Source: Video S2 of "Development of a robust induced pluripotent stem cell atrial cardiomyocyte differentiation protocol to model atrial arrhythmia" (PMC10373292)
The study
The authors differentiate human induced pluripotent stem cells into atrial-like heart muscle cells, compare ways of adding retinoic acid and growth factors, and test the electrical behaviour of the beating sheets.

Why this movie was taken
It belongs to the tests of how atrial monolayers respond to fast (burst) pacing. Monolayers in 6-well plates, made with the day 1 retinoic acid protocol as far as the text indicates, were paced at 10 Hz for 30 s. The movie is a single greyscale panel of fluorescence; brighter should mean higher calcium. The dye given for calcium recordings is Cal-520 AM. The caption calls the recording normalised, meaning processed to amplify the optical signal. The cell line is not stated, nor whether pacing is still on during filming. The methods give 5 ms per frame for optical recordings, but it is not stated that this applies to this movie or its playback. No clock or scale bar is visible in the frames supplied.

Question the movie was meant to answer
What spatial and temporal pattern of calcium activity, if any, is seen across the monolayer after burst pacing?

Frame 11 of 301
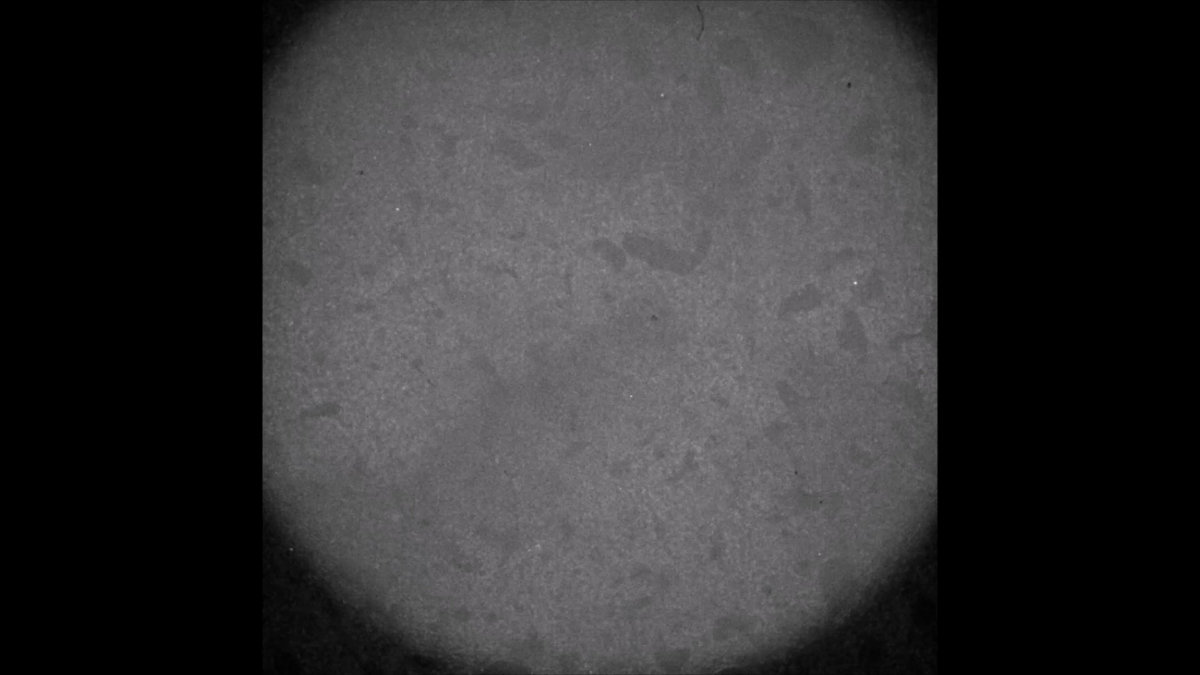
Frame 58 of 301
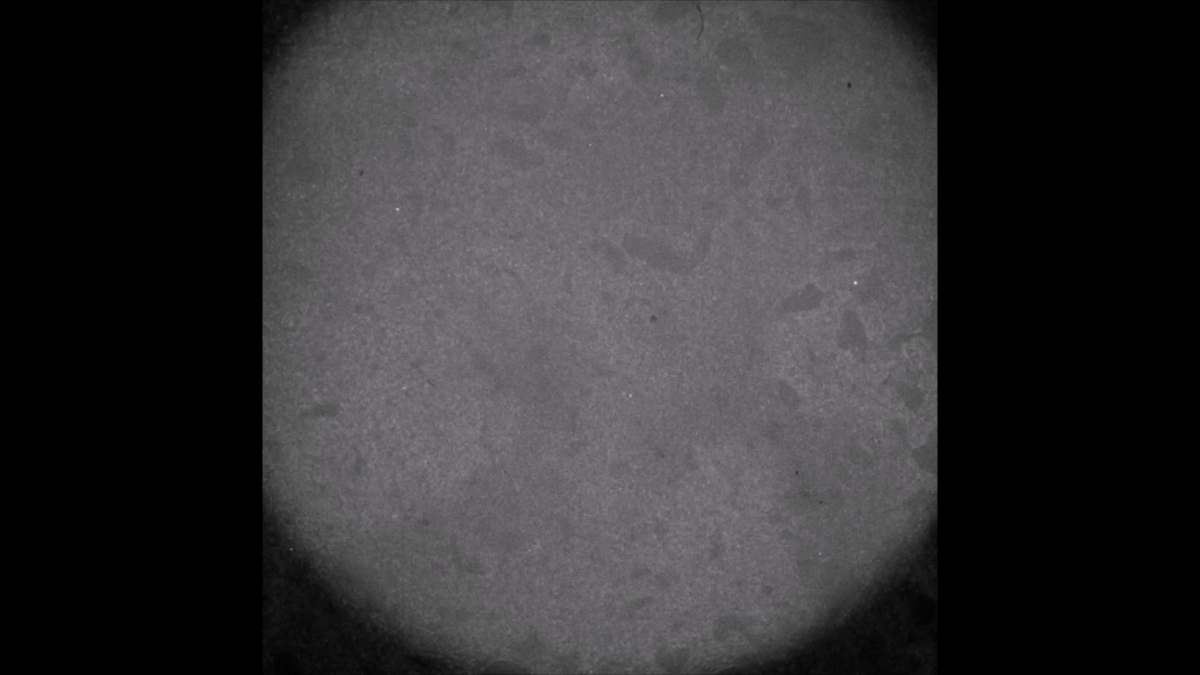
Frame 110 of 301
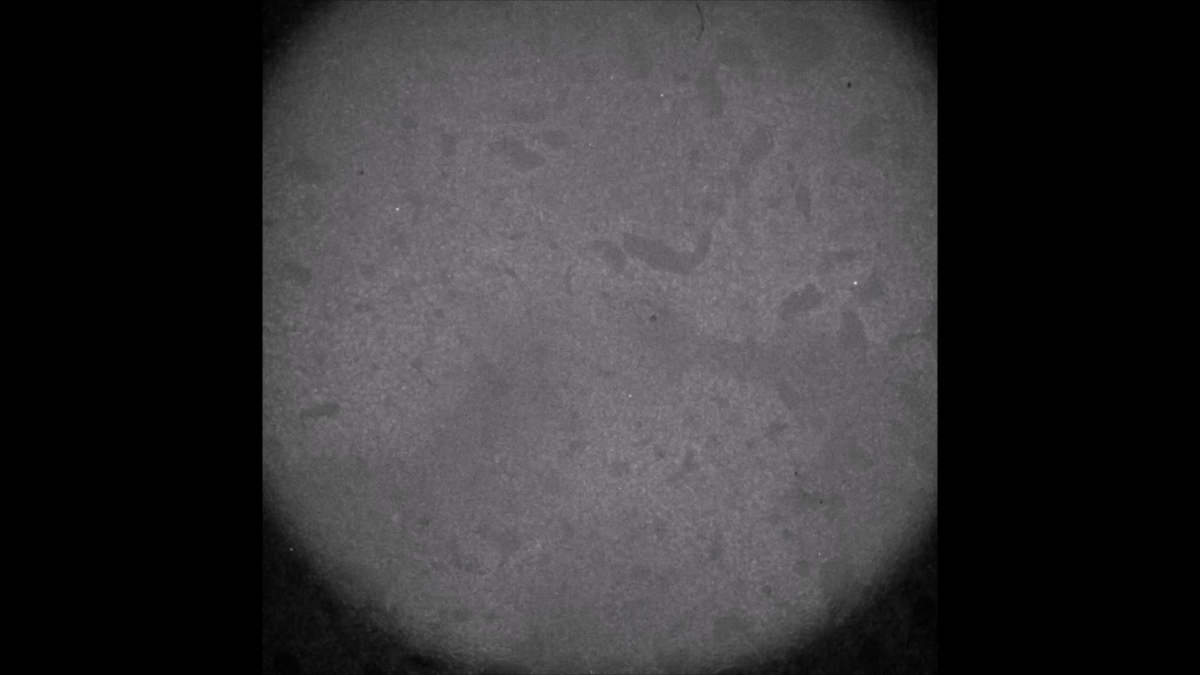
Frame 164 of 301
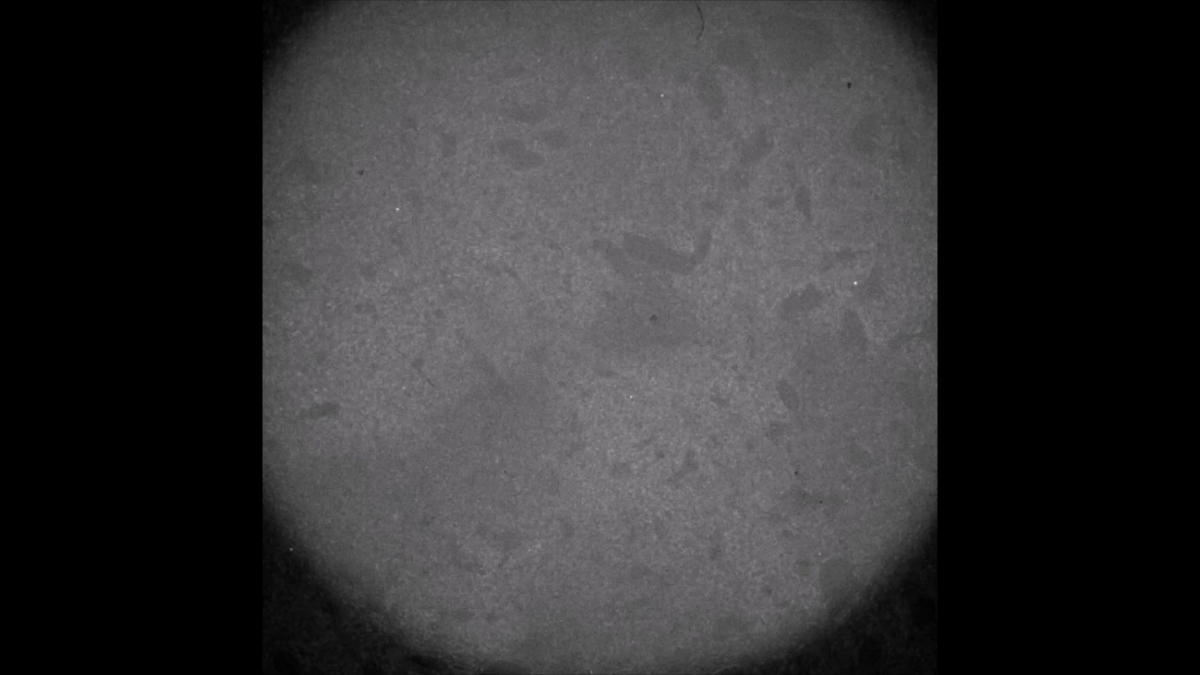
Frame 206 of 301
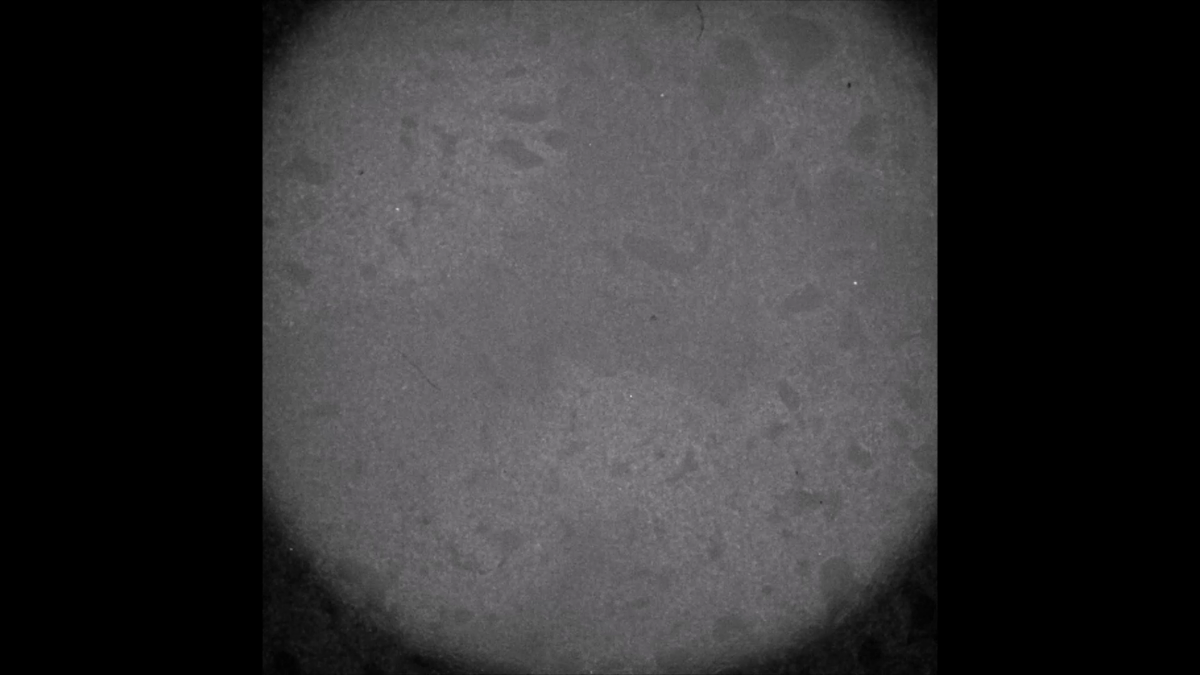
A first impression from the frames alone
Wavebreaks at the patch recur at about 45-frame spacing, five cycles of the fast rhythm. The notes place breaks at the patch near frames 79, 124 and 169. These are about 45 frames apart, equal to five left-hand cycles, and the centre was missing roughly one wave in five. The patch may therefore act as a timed gate: tissue below it drifts in phase against the incoming waves, and whichever wave arrives in its refractory tail breaks. Wavebreak would then be predictable from the difference between two rates instead of being chaotic. The sequence does not continue cleanly: later breaks near frames 195 and 267 lie in the upper centre, so the gate may have moved or the rates changed. Three events are few, and their frame numbers are approximate.

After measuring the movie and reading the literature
Waves break at one gap, regular only briefly
In one sheet of human atrial-like heart cells, fast waves broke three times at the same dark gap, five beats apart, as the slower tissue beyond slipped out of step, but neither the spacing nor the timing rule held in the rest of the recording.

The timing rule did not survive its best test. Movie S4 is the same recording and continues it by about 360 frames. After frame 185, none of two waves arriving with the breaking recovery time made a pair of wave tips, and most births came at longer recoveries. What follows is therefore claimed for one stretch of one recording.

The first reader's three breaks are real. Most of the field beats every 9.0 frames; a tongue below a fixed dark gap beats about every 11. Long-lived pairs of tips were born at the gap at frames 79, 124 and 169, five fast beats apart, nearly unchanged by smoothing and filtering. The same procedure finds exactly two lasting tips in S1, as the authors' map does.

In that stretch the mechanism fits. The tissue above keeps the fast beat and the tissue below lags more with each wave: 1.2, 3.0, 4.8, then 6.0 frames at the first break. Of 15 waves, three of three with 4-5.7 frames of recovery broke for long, two of two at 6.0 made a short-lived pair, and none of six with 7.8 or more did. But none of four with under 4 frames made a new pair. A break marks the first crossing of a mismatch, not the shortest recovery. The slip rate, one cycle per 47 frames, matches the spacing.

Several results limit this further. The fourth birth at the gap, at 246, falls in a missed beat above rather than on an arriving wave. The five-beat gap is 2 of 3 in the main movie and 2 of 9 with S4. Equal gaps arise by chance in 22% of draws, the 5,5 pattern in 4%. Detecting a tip already requires a large phase mismatch, so part of the link is built in. After about frame 185, slip moves to tissue above the gap and breaks also start at an upper site. The gap looks like a place where breaks start, not a timer.

Cause is untested: refractory tissue below is an inference from calcium timing, with no voltage record and no intervention. The one independent recording, S1, has no births to test.

The source paper counts more than 500 transient tips and shows one pair at this place in Fig. 5C, without comment; I found no rates, sites or timing in the passages read. Block from rate mismatch at a slow-recovering region is known from simulation. I call this a new case of a known kind, of modest interest.

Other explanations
1. True 5:4 lock (Wenckebach). For: five waves above for four below in 2 of 2 intervals. Against: delay grows nearly evenly; the 7 later gaps are not 5. Probability 0.1.
2. Irregular breakup with equal spacing by chance. For: equal consecutive gaps in 22% of random draws, 5,5 in 4%; later births irregular; recovery rule fails held out. Against: orderly delay climb before 3 of 3 breaks. Probability 0.12 for the window; most likely description of the recording as a whole.
3. Detection artefact at a signal-poor gap. For: phase inside the gap is ill defined, and tips at block lines are unstable (PMC8494009). S4's filtered map gives different short births from mine (134; several at 168). Against: three births recur over settings, front held in raw signal, exactly two tips in all 300 frames of S1. Probability 0.03 for the three long births; higher for the short pairs.
4. The patch is itself a timer. Against: it is static, and from about frame 185 slip moves above it (left-above 0.1 to 1.7 cycles by 301). A place where breaks start is the safer reading.

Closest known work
Nearest: PMC4935945 (opened by passage): simulated spiral faster than a heterogeneity's refractory period gives Wenckebach block there, and the block zone moves towards the source. Same: rate mismatch, block moving upstream. Differs: simulation, 2:1 block, no timed tip births, no gap.
PMC1261529 (opened by passage): simulation, break at the border of regions with different recovery. Differs: S1S2S3 pacing.
PMC8494009 (opened by passage): block lines as phase defects carrying singularities. Differs: rabbit hearts and simulation, no timing rule.
PMC6438583, PMC7417656, PMC13710728, PMC13441843: listing only, not opened.
Left as new: one recording of a human iPSC atrial-like sheet in which three breaks at one gap followed measured slip. The principle is not new.

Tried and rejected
Five-cycle gate for the whole recording: rejected, 2 of 9 gaps. Recovery threshold as a general predictor: failed held out, 0 of 2 in the breaking bin. 'One pair per lost cycle' (in my first draft as nearly required): withdrawn. From 301 on, S4 shows about 4.5 lost cycles left-to-below and about 1.5-2 above-to-below, against six listed births; unwrapped counts are unreliable where tips cross the points, so it is unproven either way. S4 slip times (96, 134, 178) follow the births by 9-17 frames and are not used as timing evidence. S4 limits: every second frame, filtered map; births differ between my two linkings (a check against 39), and activation times agree with the main movie to a median 0.3 frames. Breaks at the upper site were not tested for recovery. Conversion to seconds not attempted: 5 ms per frame would imply 22 beats per second.

